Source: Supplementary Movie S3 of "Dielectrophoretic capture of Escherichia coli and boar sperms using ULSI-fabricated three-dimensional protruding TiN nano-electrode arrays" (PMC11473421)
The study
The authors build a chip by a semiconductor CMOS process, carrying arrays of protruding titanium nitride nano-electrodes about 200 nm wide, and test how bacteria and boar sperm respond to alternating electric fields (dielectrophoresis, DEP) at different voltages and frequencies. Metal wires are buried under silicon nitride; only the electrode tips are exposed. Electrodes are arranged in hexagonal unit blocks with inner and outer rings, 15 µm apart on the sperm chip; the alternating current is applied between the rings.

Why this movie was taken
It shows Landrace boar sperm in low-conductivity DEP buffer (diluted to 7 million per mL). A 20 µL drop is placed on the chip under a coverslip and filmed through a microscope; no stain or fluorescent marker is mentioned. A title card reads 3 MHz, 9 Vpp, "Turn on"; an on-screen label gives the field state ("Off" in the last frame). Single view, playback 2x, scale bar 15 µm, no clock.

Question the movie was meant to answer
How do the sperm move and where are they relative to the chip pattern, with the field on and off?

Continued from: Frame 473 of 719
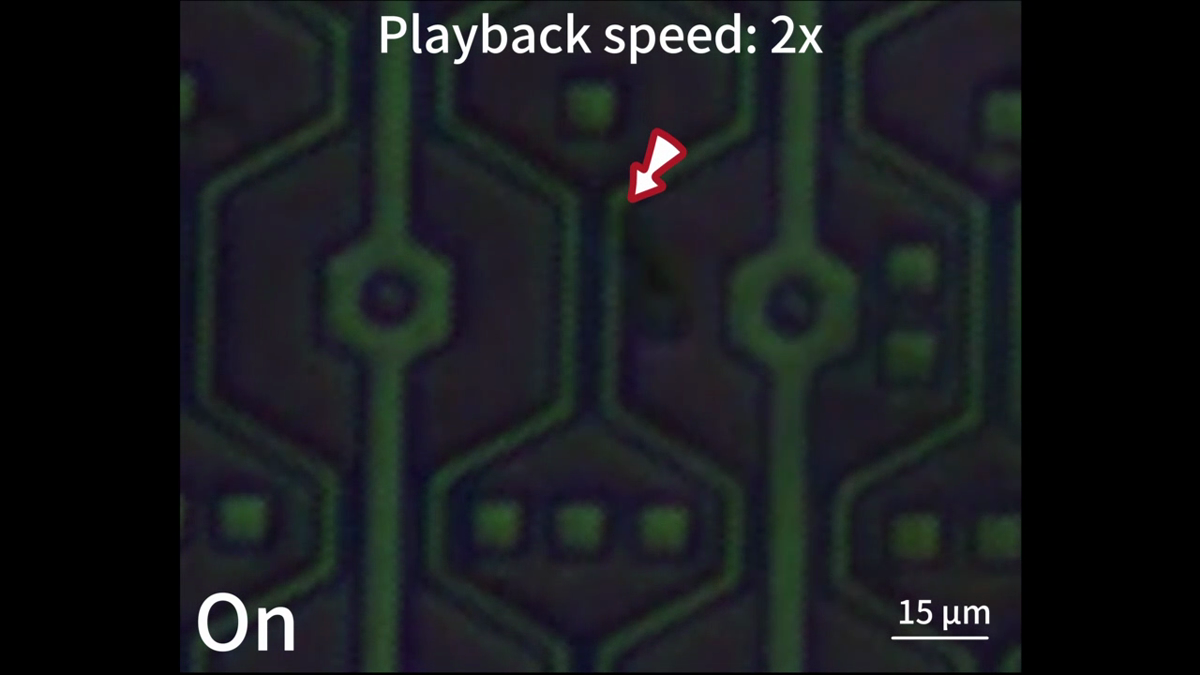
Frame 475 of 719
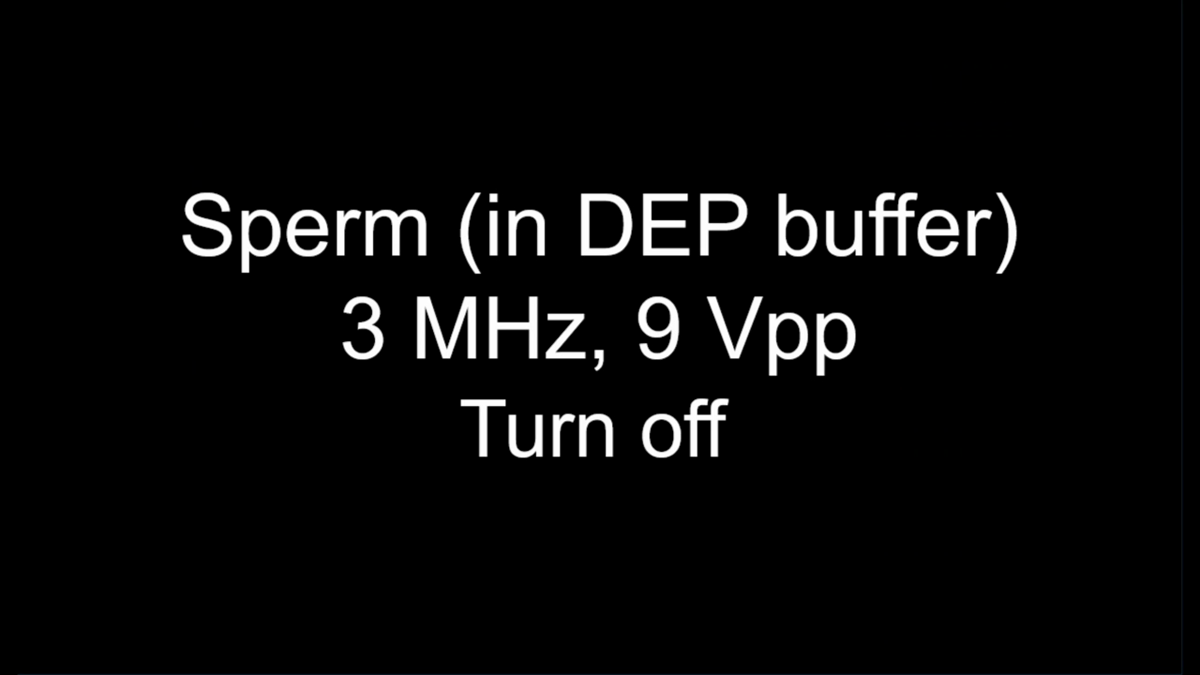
No sperm are visible now: a card announces "Turn off" for the same 3 MHz, 9 Vpp condition, so the cells' response to losing the field is still unknown. The last view left one sperm leaning inward from the right unit's outer ring, apparently still turning.

Removing the field is the release test for that cell. An induced dipole lasts only while the field drives it, relaxing in well under a millisecond, so any DEP pull should vanish almost at once. A motile sperm held only by DEP should then swim off; boar sperm typically cover tens of micrometres per second, enough to leave a unit quickly. A sperm stuck to the chip would keep pivoting in place, and one circling along the surface would carry on much as before. Loss of motility would suggest harm during exposure, though other stresses could cause it. The cut may also break continuity, so the next cell seen need not be the marked one.

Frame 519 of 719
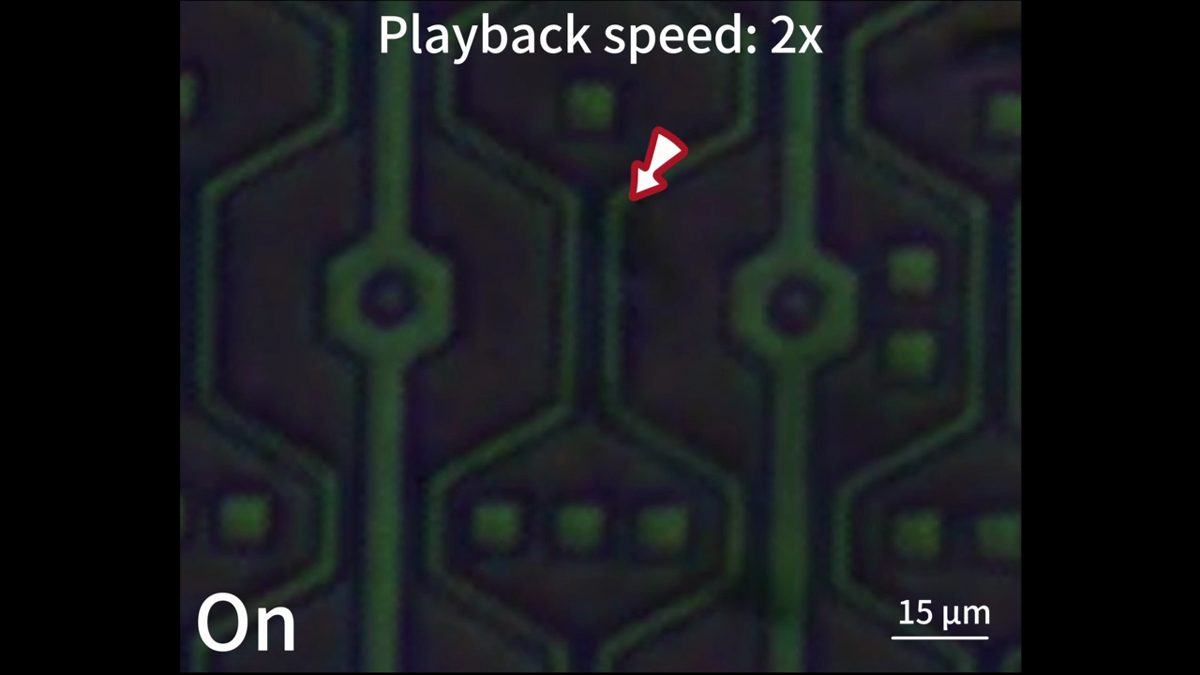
The field is still labelled on, and the release test has not begun: this view repeats footage shown shortly before the card, when the marked sperm was turning by the upper paired rings. The same cell lies faintly just inside the right unit's border below the arrow, with a thin shadow at the junction, and the same passing sperm lies low on the right buried wire. It therefore adds no new evidence that the cell is being held; it only resets the scene before switch-off.

As before, the marked sperm is dim, probably because its flat head is tilted out of the shallow focus. No cells are gathered along the rings, so at 9 Vpp any attraction acts on only a few cells that come close, while others pass.

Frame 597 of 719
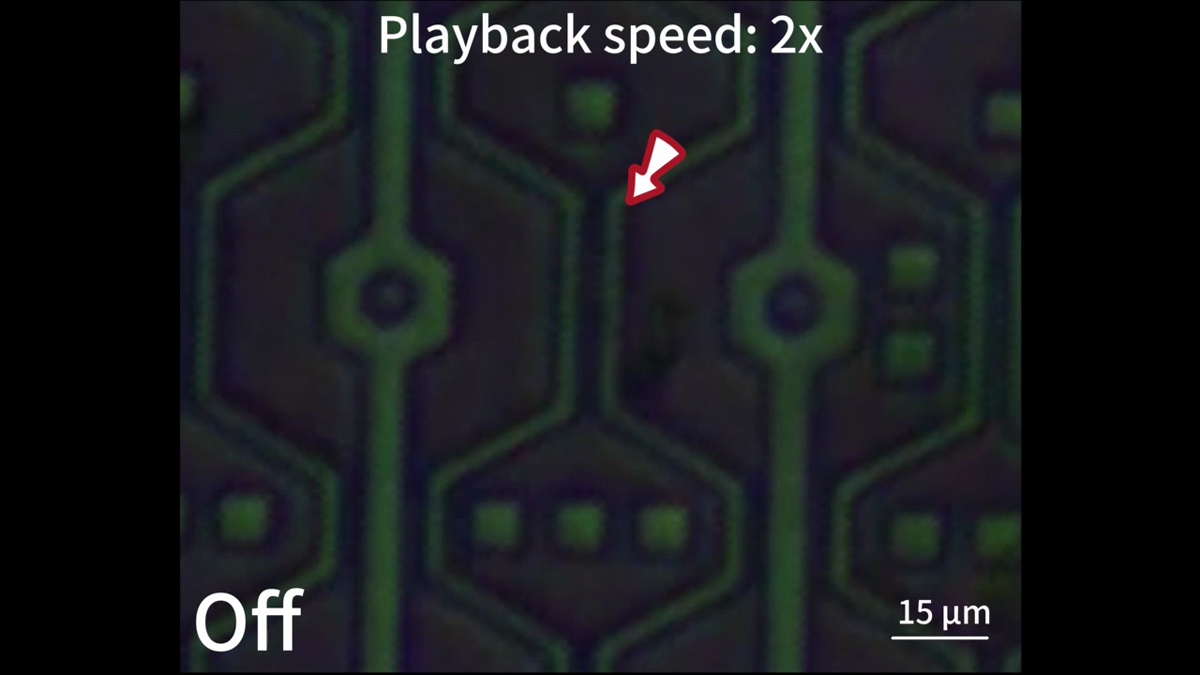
The marked sperm is shown again pivoting at the upper paired rings, but most of this stretch replays what was seen before the card, now at half the pace. The slower replay shows the motion better: the denser end keeps within about 5 µm or so of the border near the arrow while the flagellum points toward the left inner ring, then the right inner ring, then up past the corner. This strengthens the picture of a head kept in place while the tail swings the cell round, but it is the same event, not a second one.

Only the last few views labelled "On" are new. In them the sperm is still turning, its body several micrometres inside the right unit, before the label reads "Off", so thrust can apparently carry it off the border without switching. Just after "Off" it lies crosswise, then nearly upright, between outer and inner rings, about 10 µm farther in and down.

It has not left, so release by field removal is unproven. From here each step between views covers half as much real time as in the first part, which matters when judging how promptly it goes.

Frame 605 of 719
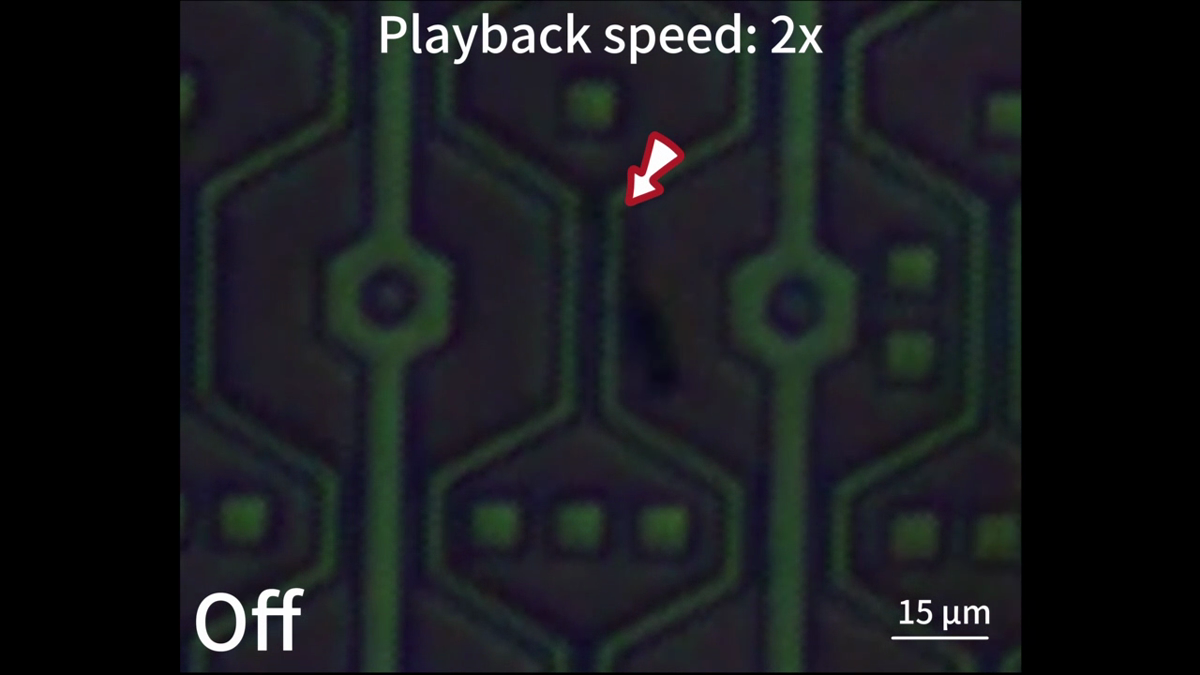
With the field off, the marked sperm has not swum away: it turns and changes visibility almost on the spot. Its body fades to a faint, broken shadow slightly nearer the inner ring, then returns much darker, slanting from beside the right unit's outer ring down and inward. Its centre lies only about 2 µm from where it stood just after switch-off. The dark profile is now roughly 15 µm long, more than a head, so it probably includes the midpiece or part of the flagellum.

The fading and return fit a live cell rolling its flat head or tilting through the shallow focus, which suggests that its flagellum still beats after exposure. DEP attraction should already be gone, so lingering here is not the prompt departure expected of a cell held by DEP alone. Weak sticking to the chip or tight surface circling gains some support, but the interval is probably well under a second, too short to rule out release.

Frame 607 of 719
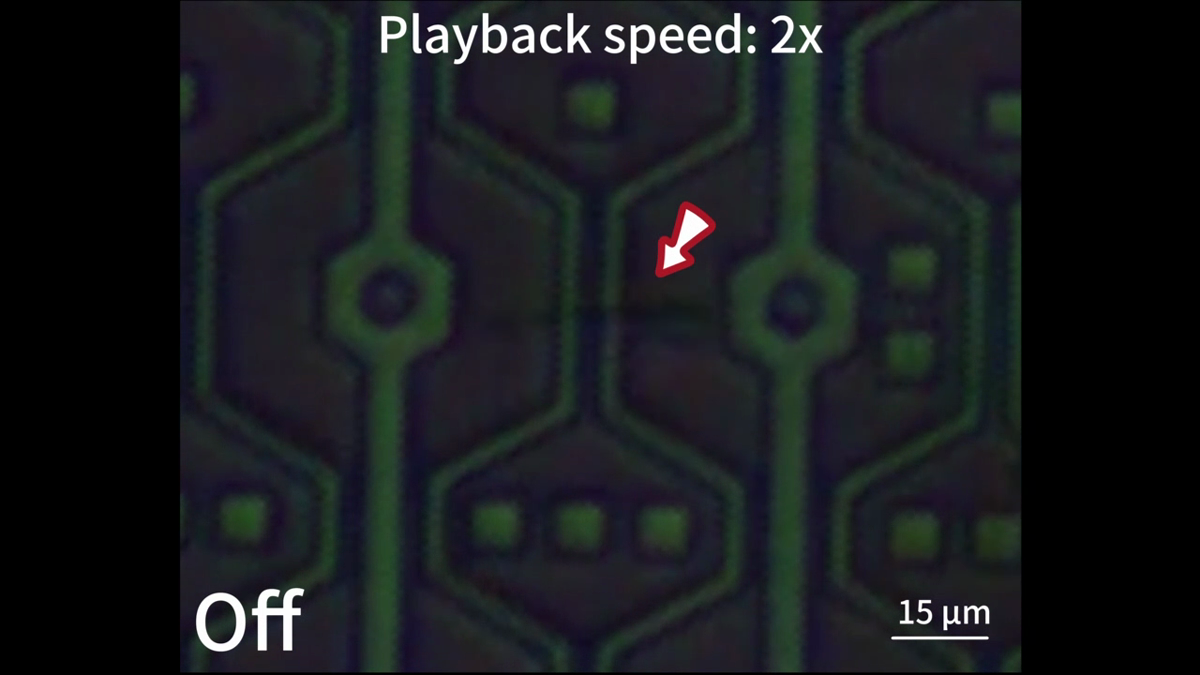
The marked sperm, if it is still the same cell, has swung from its steep slant to lie crosswise between the right unit's outer and inner rings, with its densest part only about 5 µm from where it was. A much fainter line continues across the paired outer rings into the left unit. Together they span roughly 35 µm, most of a boar sperm's length, so this is probably head and midpiece with the flagellum trailing behind, although motion or compression blur could lengthen it.

So quick a turn after switch-off suggests a beating flagellum rather than a cell disabled by the field. If the denser end is the head, the sperm now points toward the inner ring and may be starting to leave. But pivoting about a stuck point, or a second cell crossing, would look similar. The authors' arrow has moved off the ring corner into the unit, yet only further travel would show release.

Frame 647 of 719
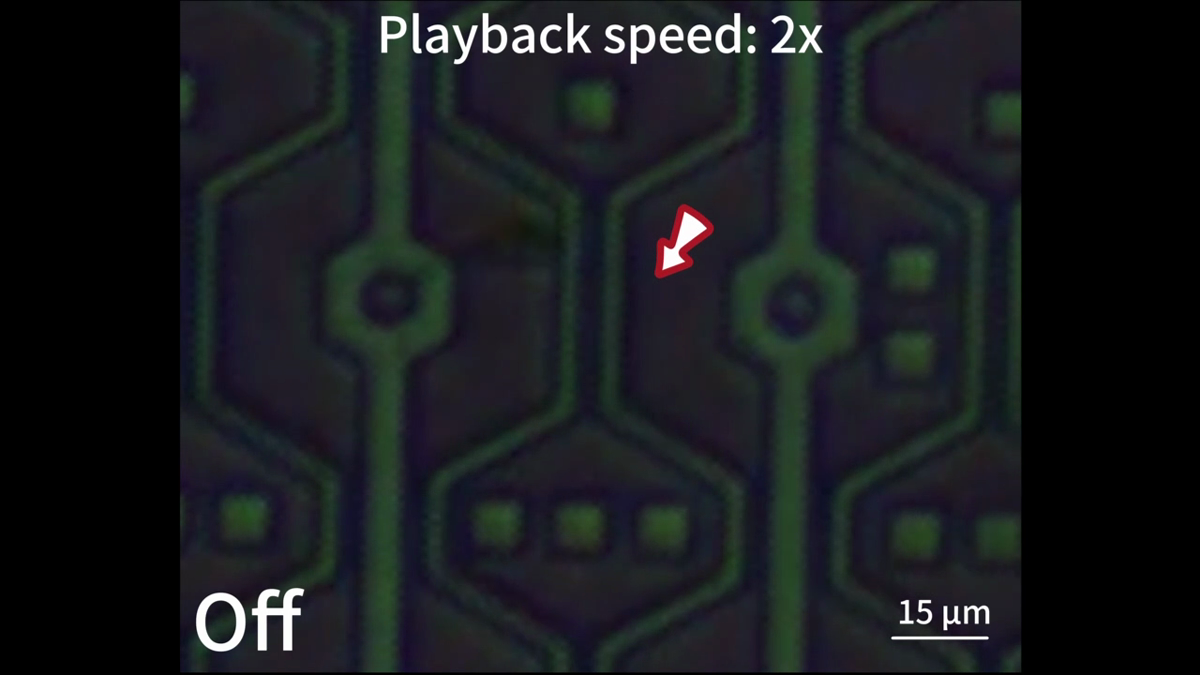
With the field off, the marked sperm leaves the right unit, but only after lingering. For about a dozen frames it goes on turning in the lower part of the gap, within about 5 µm or so, much as it did under the field. It then lies crosswise over the paired rings for several views, its dense head end on the rings and a long curved flagellum reaching toward the left inner ring. Finally the head moves up along the left unit's border and ends just inside that unit's upper corner, about 25 µm from where it started, with the tail still trailing toward the inner ring.

The curved, changing flagellum and continuous travel fit a live, beating cell and weaken the idea that it was stuck near the right ring. My guess that it would leave toward the right inner ring was wrong. The first shift, some 12 µm across the rings, carries the head toward its own tail, which fits drift or an unresolved turn; the later climb along the border looks head-first.

The pivoting of the whole cell about a ring gives way to a steadier trailing tail. That is compatible with DEP release, but the delay and the earlier shift off the border under the field keep it short of proof.

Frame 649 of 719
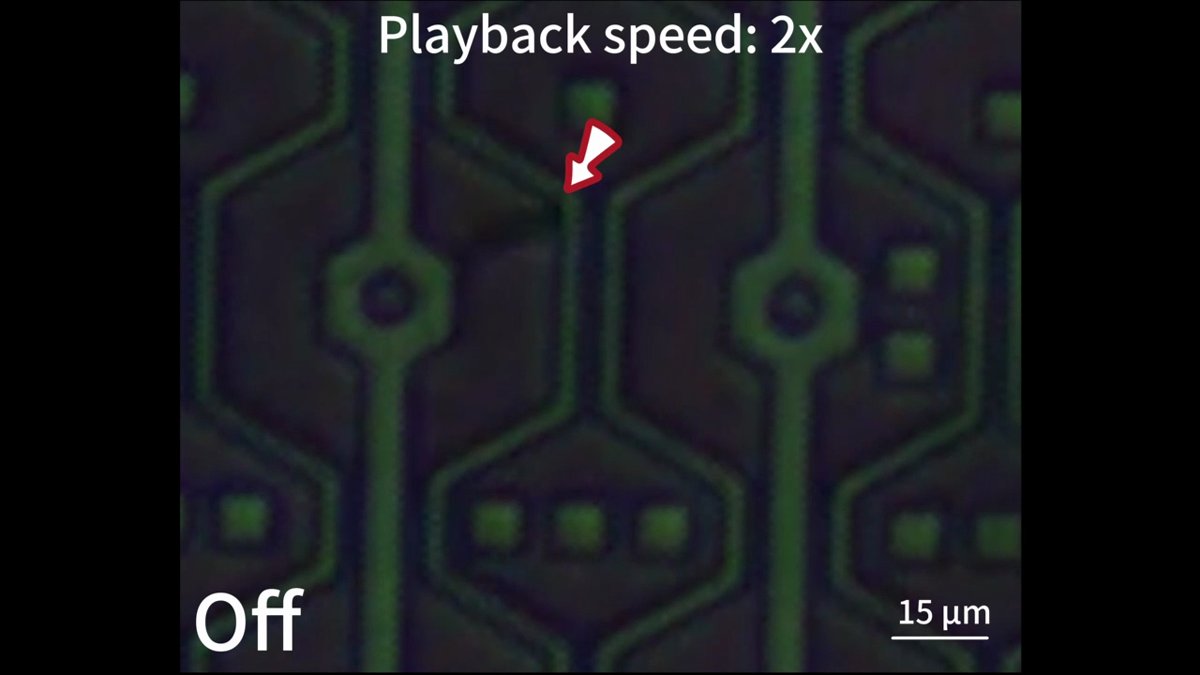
The sperm is still just inside the left unit's upper corner with the field off, and it barely travels in this very short interval. Its blurred body changes from lying nearly crosswise to a darker slant running from the corner down toward the inner ring. That profile is about 14 µm long, so it probably includes midpiece as well as head. The slight turn fits a beating flagellum or a cell rolling through the shallow focus, but passive drift could look similar over so few frames.

The authors' arrow has jumped about 19 µm to this corner, so they evidently treat this as the marked cell; that supports the crossing between units, though it does not prove identity. A sperm beside an outer ring without the field also weakens my earlier use of closeness to the tips as a sign of attraction: with rings this closely spaced, a free swimmer will often be near one.

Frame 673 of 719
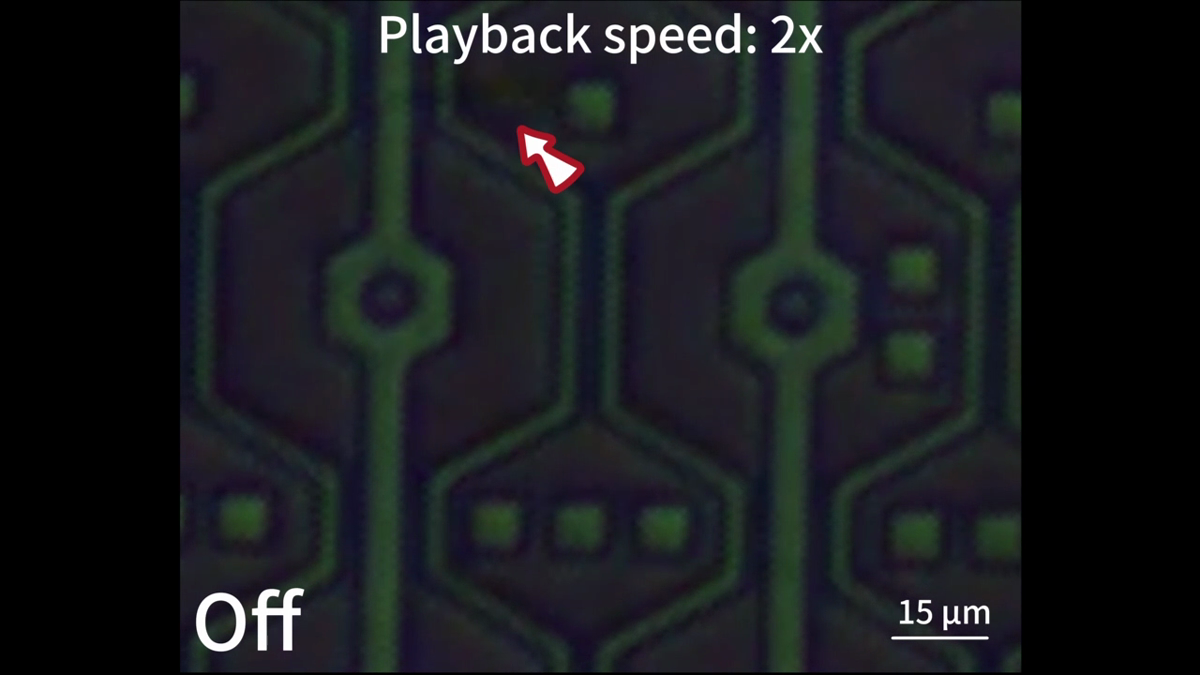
With the field off, the marked sperm keeps travelling, so it is probably neither stuck to the chip nor disabled by the exposure. From the left unit's upper corner it first lies along the sloping outer ring, then crosses into the neighbouring unit, where a blurred, nearly upright body appears to the left of the upper pad. That covers about 19 µm in the first third of the interval, a brisk move with a turn that fits a beating flagellum better than slow settling, though flow is not excluded.

It then lingers as faint smudges between the ring slope and the pad, and the authors' arrow catches up with it only at the end. Tilting or rising out of focus would explain the fading.

A second crossing between units supports free swimming after switch-off, but the pause beside a pad without the field shows that lingering alone is not proof of DEP. The earlier excursions under the field still make release unproven.

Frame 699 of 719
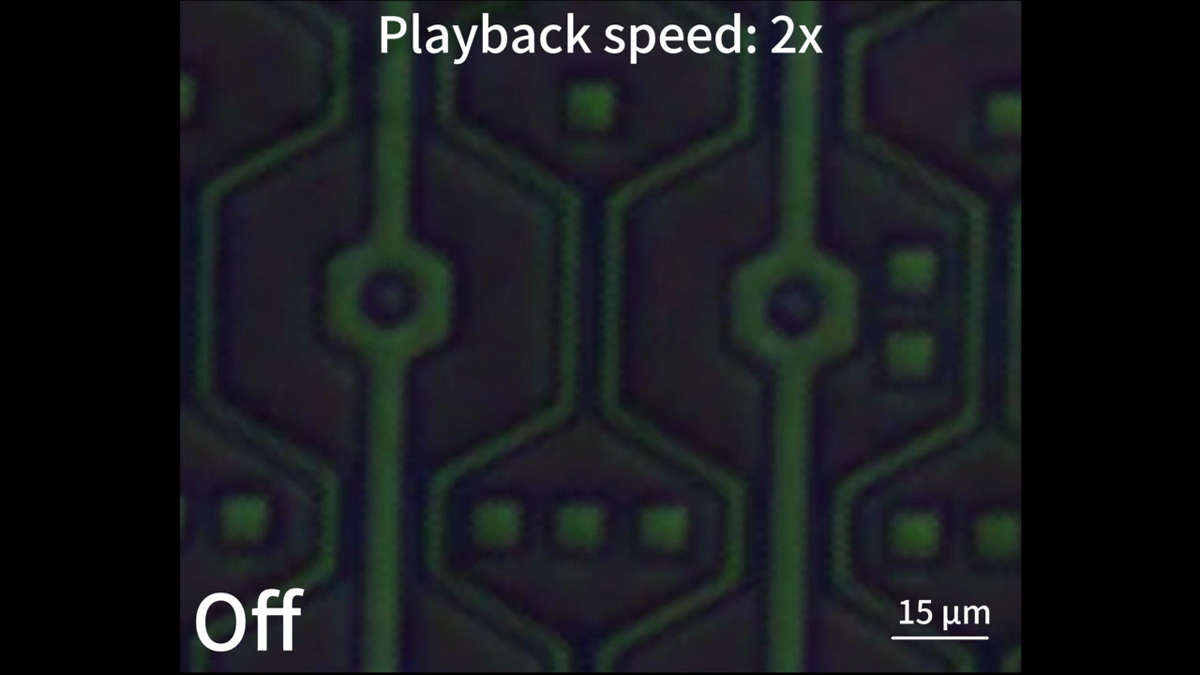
With the field off, the marked sperm swims out of this part of the chip. It first shows again as a dark body beside the ring slope near the upper pad, with a thin tail pointing back over the ring, then fades, stands upright as a faint long profile, and comes back at the upper edge. Soon after, a long curved profile, some 35 µm or more and so probably most of a sperm, extends from beside the pad across the left buried wire. After that no clear cell remains, and the authors remove their arrow.

The reappearances in new orientations, ending at the edge of the view, fit a beating flagellum carrying the cell away or up out of the shallow focus; flow could help but would not easily explain the turning.

No sperm is left lying on the rings, which argues against lasting adhesion of this cell and fits the rapid loss of an induced dipole. Yet it stayed near the rings and pad for many frames after switch-off. The movie supports at most a weak, reversible restraint of a still-motile sperm; one uncertainly tracked cell cannot establish DEP release, nor show that it is undamaged.

